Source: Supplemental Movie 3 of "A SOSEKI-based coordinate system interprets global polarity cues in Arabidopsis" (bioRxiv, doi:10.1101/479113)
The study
The authors look for plant proteins that could link the body axes to the organisation of single cells and to the orientation of cell division. They tag members of the SOK family with fluorescent proteins and image them in Arabidopsis embryos, primary roots and lateral roots.

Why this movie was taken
It is part of the basic description of SOK1, following the tagged protein over time in a living primary root tip. The plant carries SOK1 fused at its C-terminus to YFP (yellow); no drug treatment is mentioned. Red is Propidium Iodide, a counterstain that outlines cell walls. There is a single panel, imaged on a vertical confocal microscope, with the tip of the root pointing down. The printed clock runs from 00:00 to 06:36, read as hours:minutes; with 67 frames this fits one frame about every 6 min. No scale bar is given.

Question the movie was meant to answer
Where is SOK1-YFP in the cells of the growing root tip, and does its signal change or stay the same over time as cells grow and divide?

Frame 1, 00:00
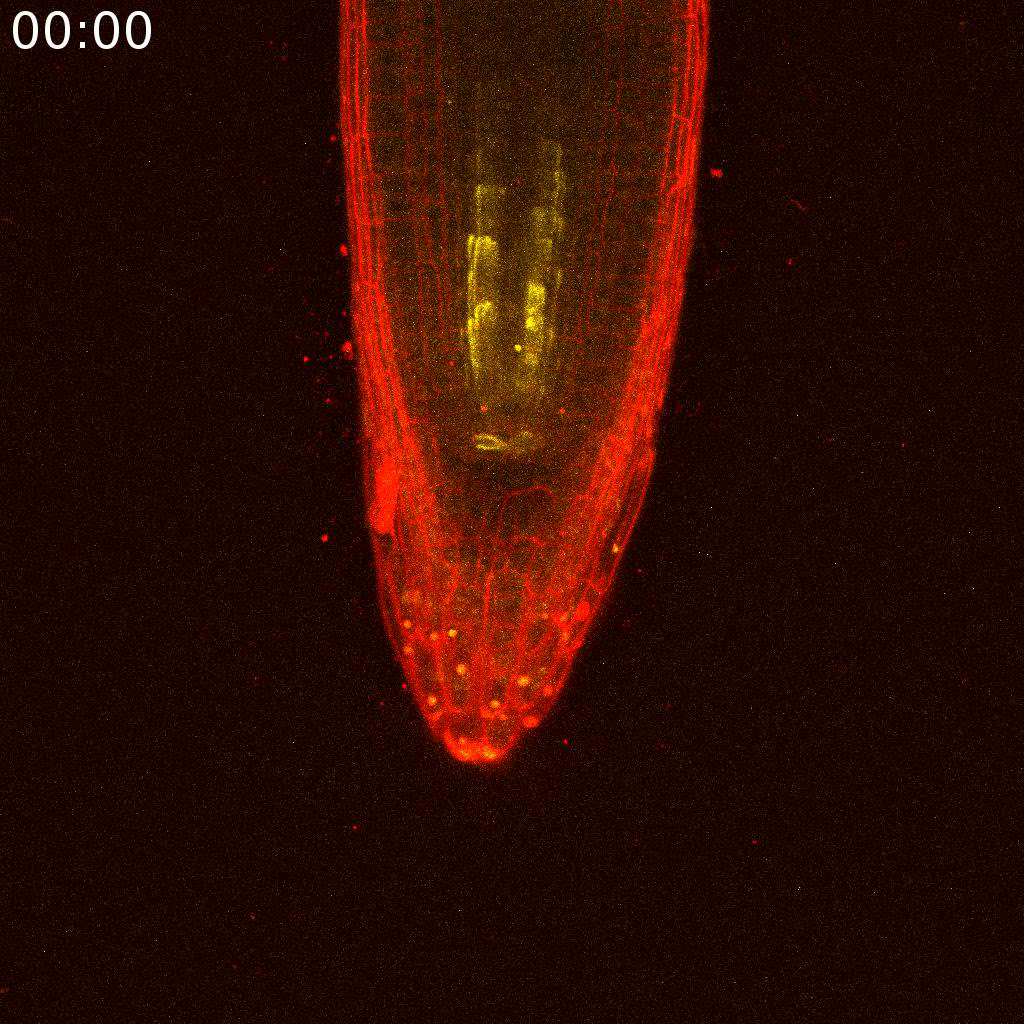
An Arabidopsis primary root grows from a meristem just behind its tip: a few rarely dividing quiescent centre cells keep the surrounding stem cells active, and their daughters divide in files. Above them the central vascular cylinder, or stele, extends toward the shoot, wrapped by endodermis, cortex and epidermis; below, the columella and lateral root cap shield the tip. Each cell must orient its division plane relative to the root's long and radial axes. The movie asks whether SOK1-YFP marks such directions inside cells, and whether that mark persists through growth and division.

At the start, SOK1-YFP is confined to the stele and a small group of cells at its base, probably the quiescent centre or adjoining initials, where it traces a flattened cell outline. In the stele it occupies two strips flanking a dimmer core, fading shootward. Several cells on one flank already look polarized: SOK1 lines their outer side and bends across the shootward end, forming hook-like corners. On the other flank it appears more diffuse, possibly because the optical section grazes cell faces. Propidium iodide outlines mostly intact cells, but fills one root cap cell, suggesting a compromised membrane; deep walls stain weakly.

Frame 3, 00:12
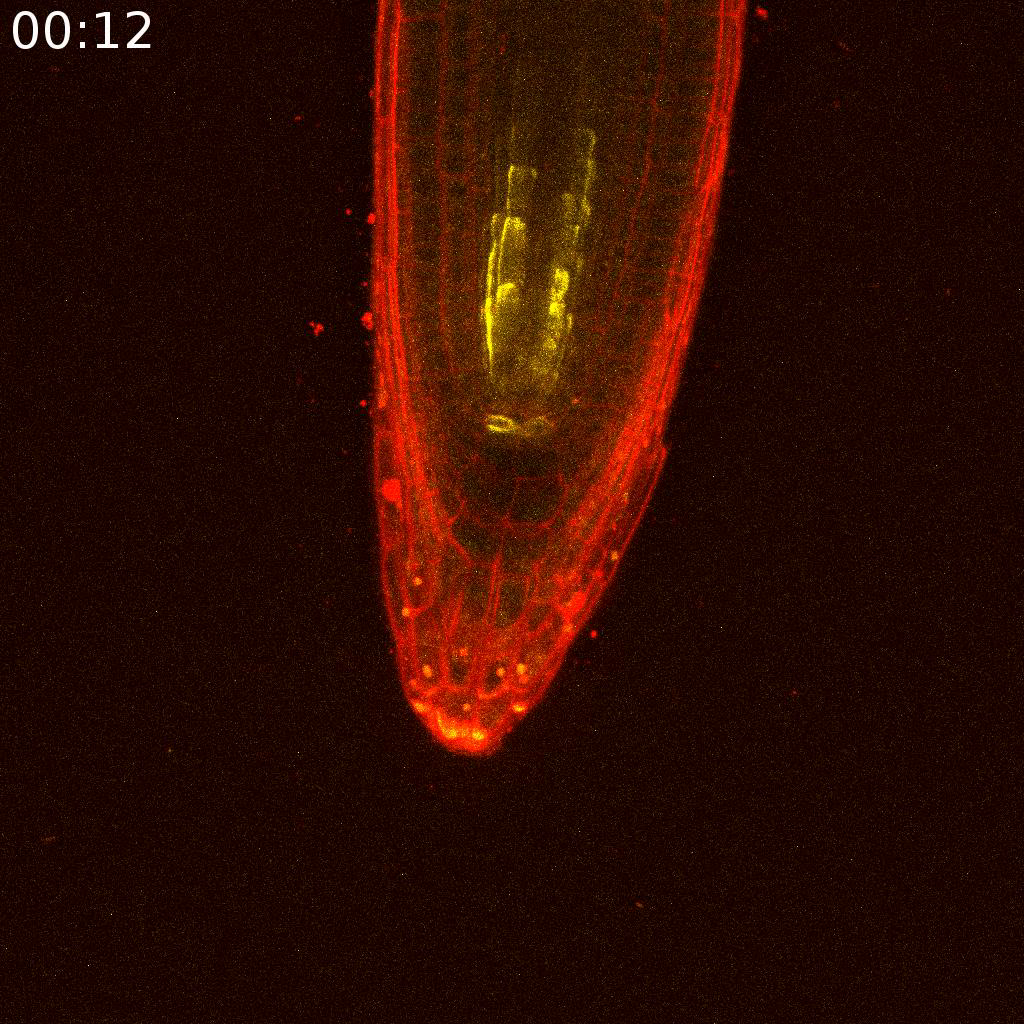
The root tip starts to swing sideways, tilting about four degrees in these 12 minutes, while the stele cells hold SOK1-YFP in place: the hooks on the first flank stay at the outer, shootward corners of the same cells, with no sign of SOK1 moving to another face. Specks in the surroundings retreat shootward by roughly a fifth of the base-to-cap distance between frames, so the tip is already advancing quickly. The outer lines now look sharper, and two parallel lines separate in part of this flank, probably from neighbouring files. A small shift in optical section could explain this and the apparent brightening, since root cap detail changes too.

The opposite flank is less uniformly diffuse than I suggested. Its most shootward labelled cell now shows SOK1 along the outer side, bending inward across the shootward end, a mirror image of the first flank. That supports a mark oriented by both the radial and the long axis of the root.

The basal cells keep outline-like SOK1. Spacing between the hooks and these cells is almost unchanged, so the advance must come from elongation farther shootward, and no division is evident.

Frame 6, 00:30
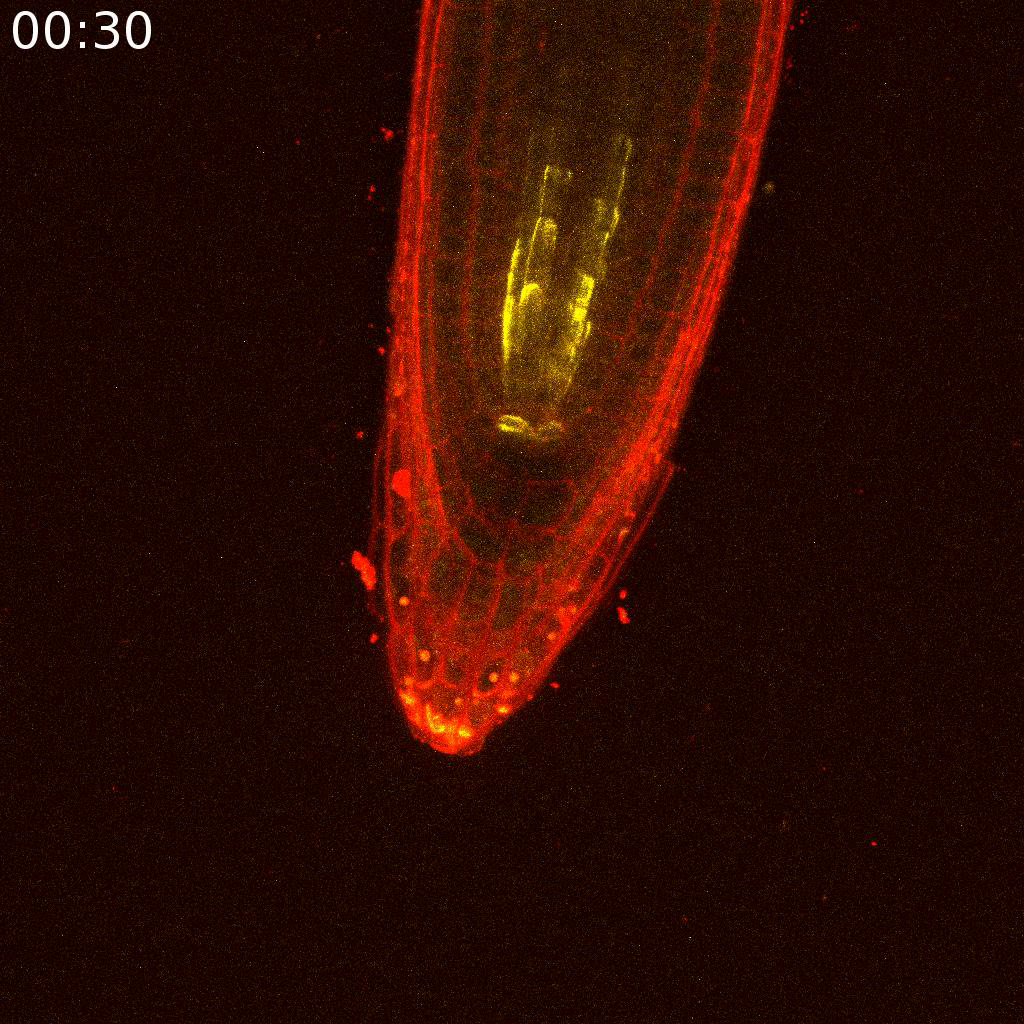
The root tip swings sideways by roughly five degrees over these 18 minutes, and SOK1-YFP turns with the stele. The visible meristem pivots almost as one piece, so the bend probably arises shootward of it, through uneven elongation of cells out of view; sliding in the mount would look similar. SOK1 stays at the same outer, shootward corners in the inner file of the first flank, as expected if its position is set relative to the cell and tissue, although so small a tilt is a weak test.

In the adjacent outer file, the lateral SOK1 line becomes smoother and stronger while its faint shootward corner drops out of view. Because the tissue is turning through the optical section, I would not call this loss of polarity. The opposite flank likewise shows clearer outer edges beside its broad patches.

The hooks keep their spacing from the basal cells within measurement error, and no division is visible, so persistence through division remains untested.

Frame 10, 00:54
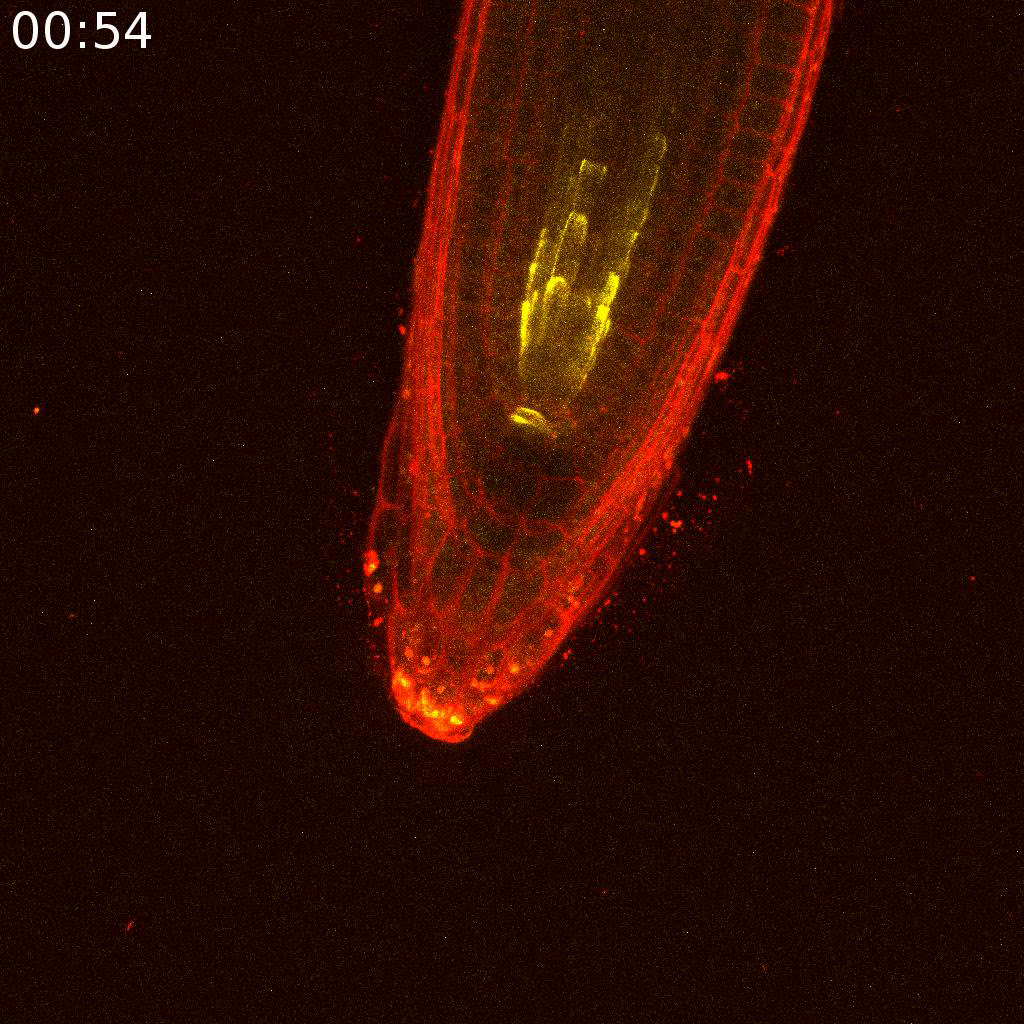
The stele cells keep SOK1-YFP at their outer, shootward corners as the root tip tilts roughly another five degrees in the same direction. The steady pivot favours continued uneven elongation farther shootward, although sliding remains possible. The three inner-file hooks keep their order and their spacing from the basal cells, so the polar mark travels with its cells.

On the opposite flank, the broad SOK1 patches narrow toward outer-edge lines, supporting the idea that the earlier diffuse look came from grazed cell faces. In the first flank's outer file, the lateral line resolves into stepped segments, so its earlier smoothness was probably several stacked cells seen together.

One basal cell retains its flattened SOK1 outline while its neighbour fades almost completely. The dye-filled root cap cell disappears over the same period, so the section is probably shifting; I would not infer SOK1 loss. No division is evident.

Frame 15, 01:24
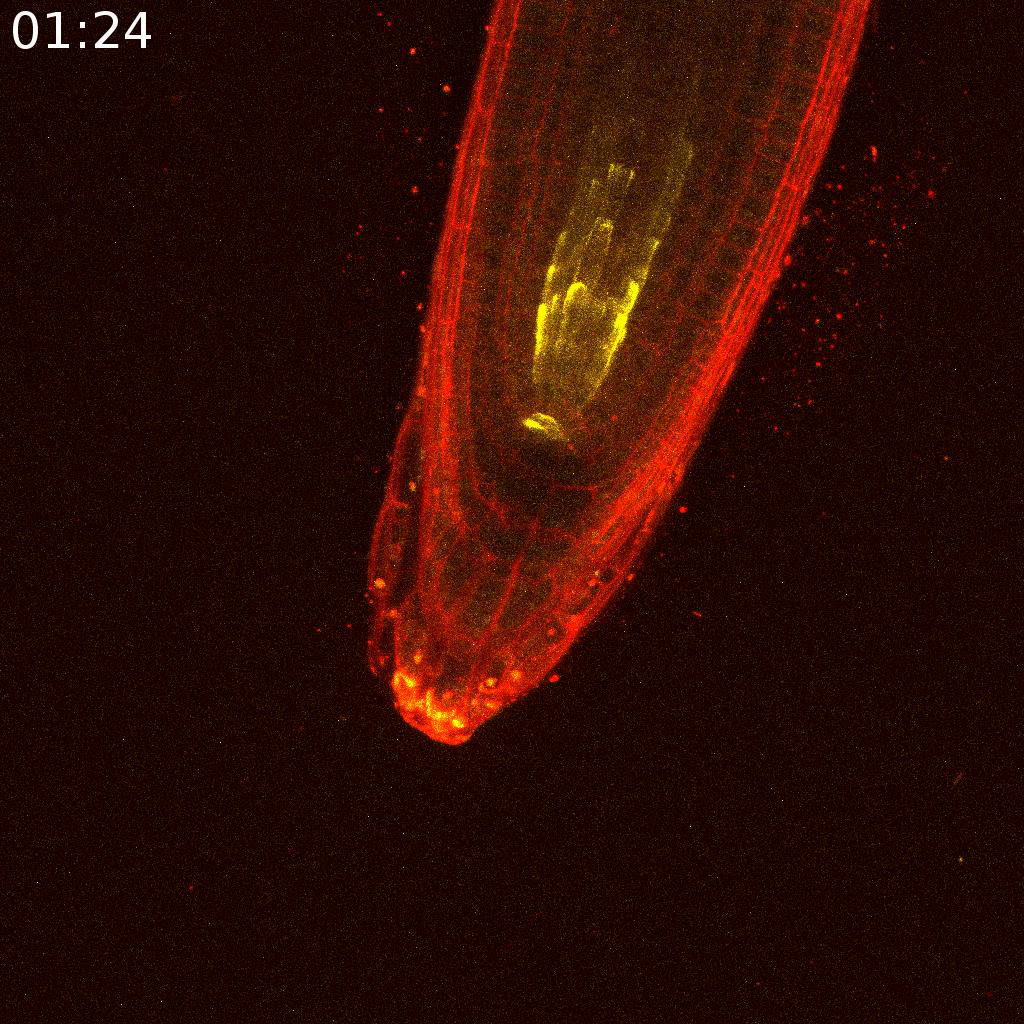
The root is growing steadily forward while its meristem cells hold SOK1-YFP in the same corners. Specks on both sides, even far from the root, retreat shootward together along nearly the same axis, so the microscope evidently follows a tip advancing through its surroundings. In 30 minutes the tip gains about the distance between the basal SOK1 cells and the end of the root cap. Spacing from those cells to the three inner-file hooks increases by only 1–2%, near measurement error, so most elongation must occur shootward of view, as in other Arabidopsis roots. This makes the passive sliding I allowed earlier less likely. The tip tilts only another two degrees or so, a slower pivot that may be nutation.

On the opposite flank, the outer, shootward corner above the brighter cells, present since about 00:36, stays in place and stands out more clearly, keeping the mirror symmetry. The basal outline persists, and no division is evident. An outer root cap layer stands further from the flank, probably beginning to shed.

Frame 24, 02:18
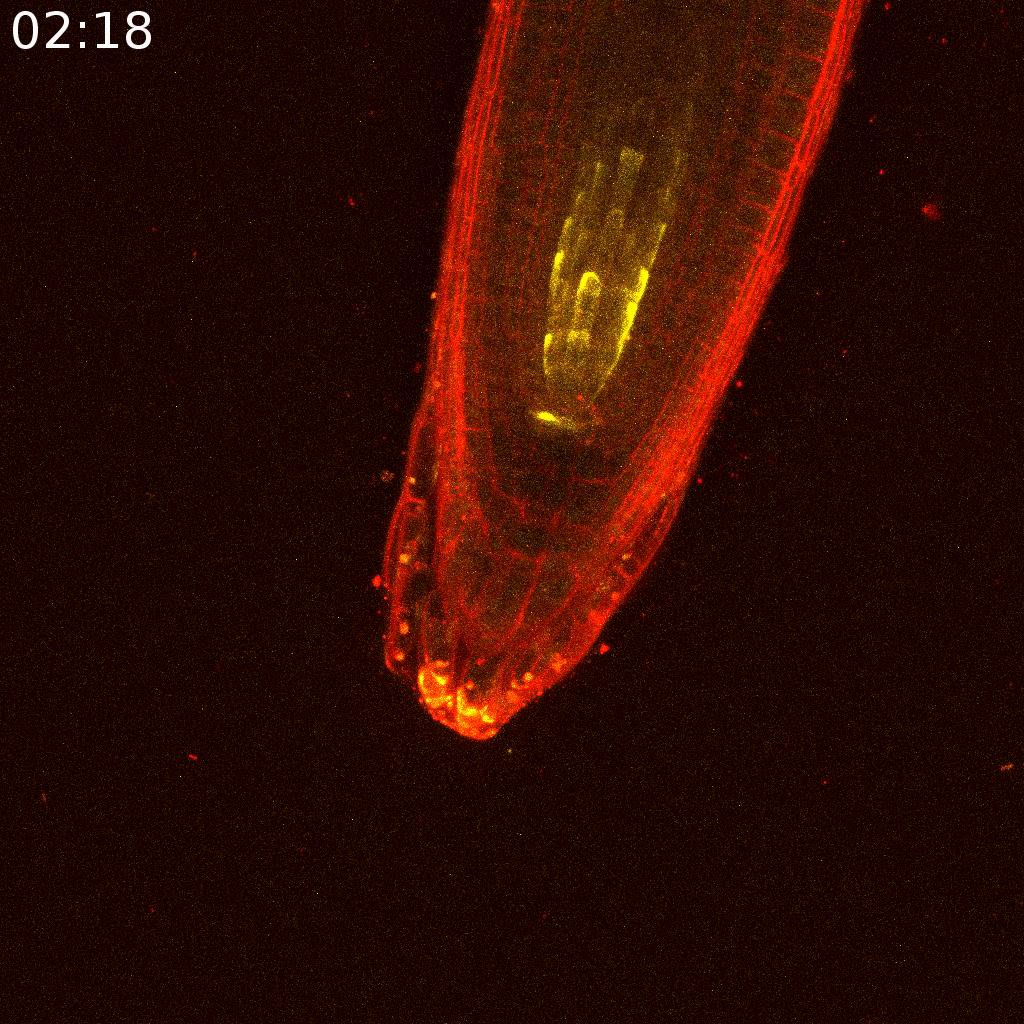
The stele cells keep SOK1-YFP at their outer, shootward corners while a new SOK1 mark appears closer to the root tip. A transverse band becomes visible by about 01:42 in or beside the inner file, roughly midway between the lowest hook and the basal cells, and strengthens steadily until 02:18 without shifting. The first flank's outer line, almost continuous before, now has a gap and restarts at that level. A division followed by polarization of the lower daughter could do this. Propidium iodide cannot decide, because it resolves no cross-walls in the labelled stele, even at lasting cell ends. The basal outline loses its shootward edge within one frame at about 01:42, so a shifted section is as likely.

The hooks now lie about 1–3% farther from the basal cells, the most shootward one gaining most, as slow meristem growth would give, though each step is near measurement error.

The sideways swing stops at about 01:36 and the tip turns back about two degrees toward vertical, which fits nutation or gravitropic correction. The outer root cap layer gapes wider at its tipward end but remains attached, supporting progressive shedding.

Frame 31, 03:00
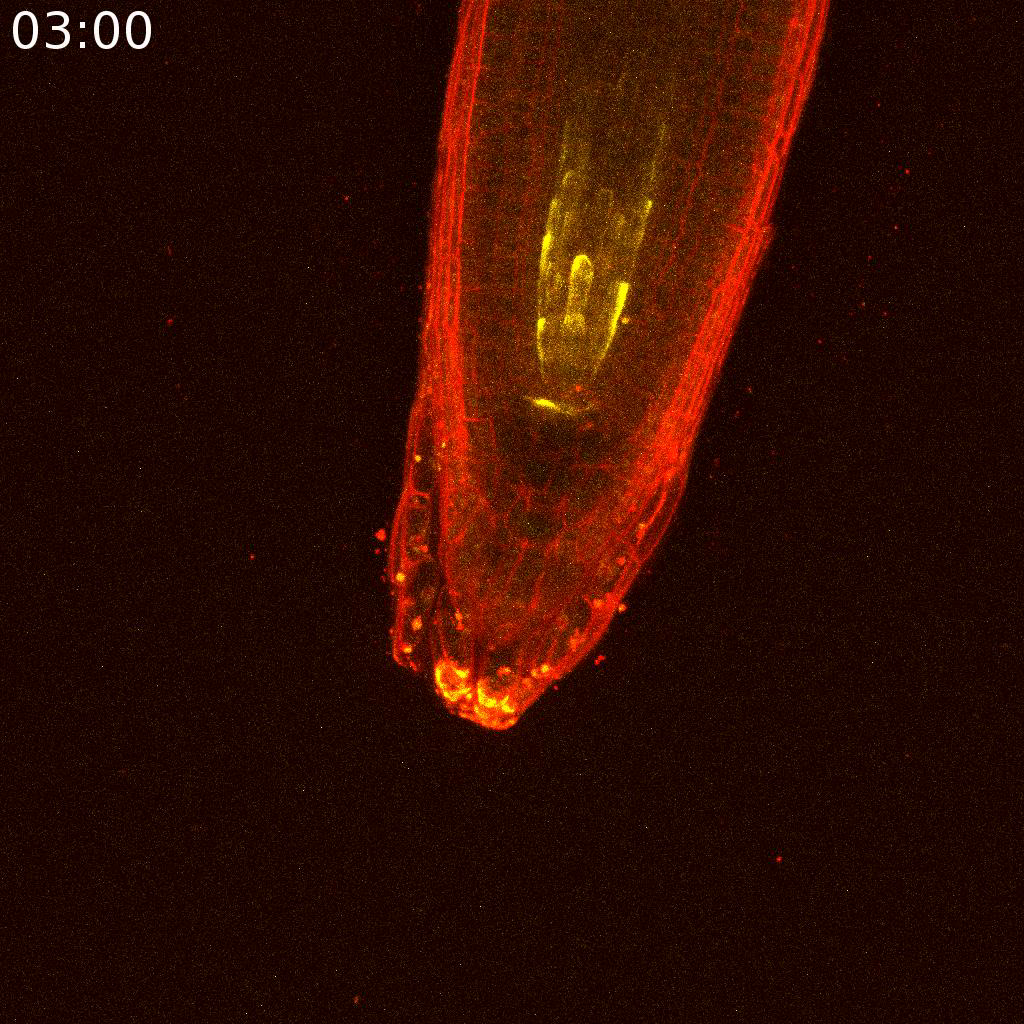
The stele cells keep SOK1-YFP at their outer, shootward corners for another 42 minutes, and the newer mark near the tip proves stable. The transverse band beneath the first flank's lowest hook stays at that hook's distance and now reads as a small arch capping the cell below, level with the restart in the outer line. This favours a real cell end; whether it came from a division is still unresolved.

On the opposite flank, one outer corner fades between 02:24 and 02:36 while the tipward neighbour's outer line thickens. A shootward patch in the core dims then too, and epidermal cross-walls blur, so the optical section has probably shifted; SOK1 removal is less likely.

Specks still stream shootward at much the earlier rate, so the root grows steadily, yet hook-to-base spacing changes by about 2%, within error. The tip continues turning back toward vertical, by several degrees, and the loosening root cap layer remains attached.

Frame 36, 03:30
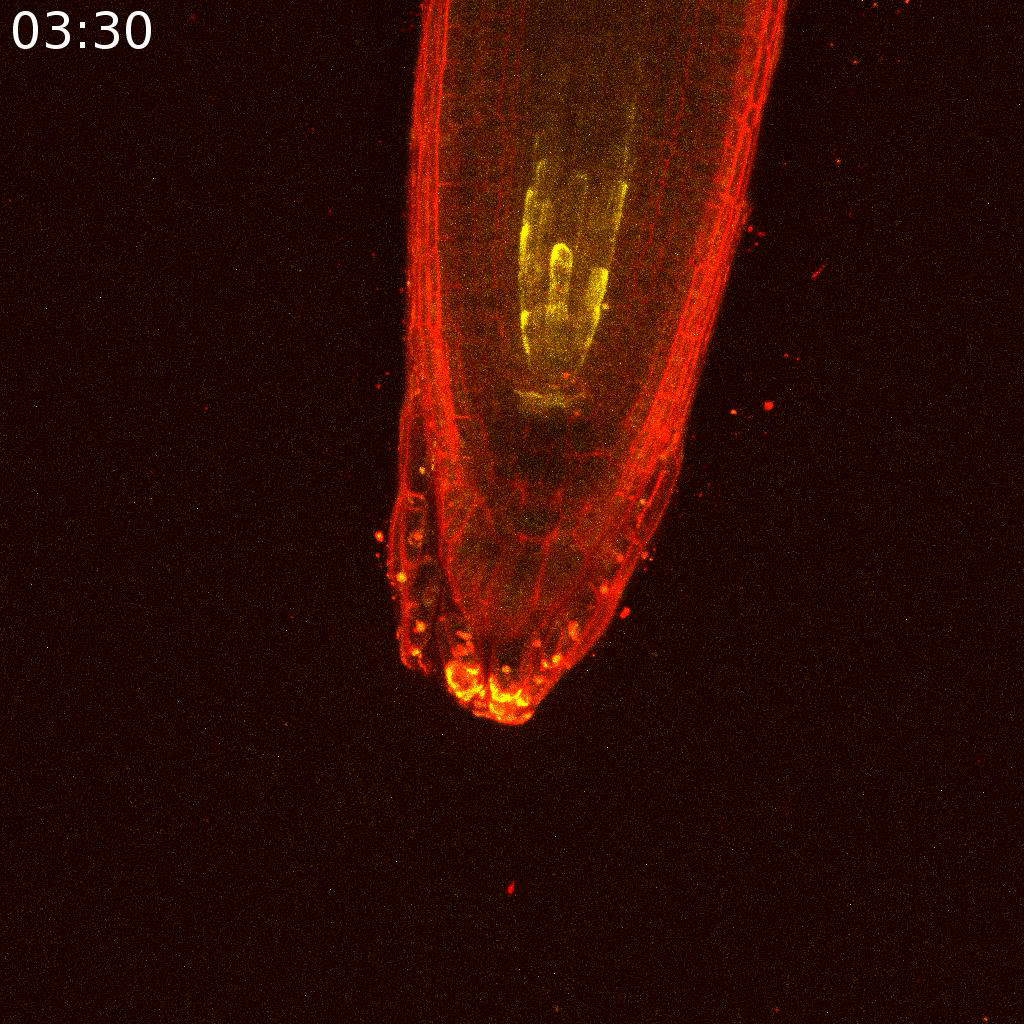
The stele cells probably keep SOK1-YFP at the same outer, shootward membrane domains, even where its apparent shape changes. On the opposite flank, the brightest outer line widens from about 03:18 into a patch with a sharp shootward edge, as expected if the tilting tissue brings more of a cell face into the optical section. At the base, the bright slanted line becomes a dimmer, flattened outline with two edges between 03:24 and 03:30. That is fast for protein redistribution, and nothing similar happens in the first flank or the core, so a section shift is likelier. It also makes the earlier basal flattening look like a change of view.

The arch and hook in the core, and the first flank's outer corners, hold their spacing within error. The tip gains nearly another cap-length while turning about 4–5 degrees toward vertical, so growth still comes mainly from elongation out of view. No division is resolved.

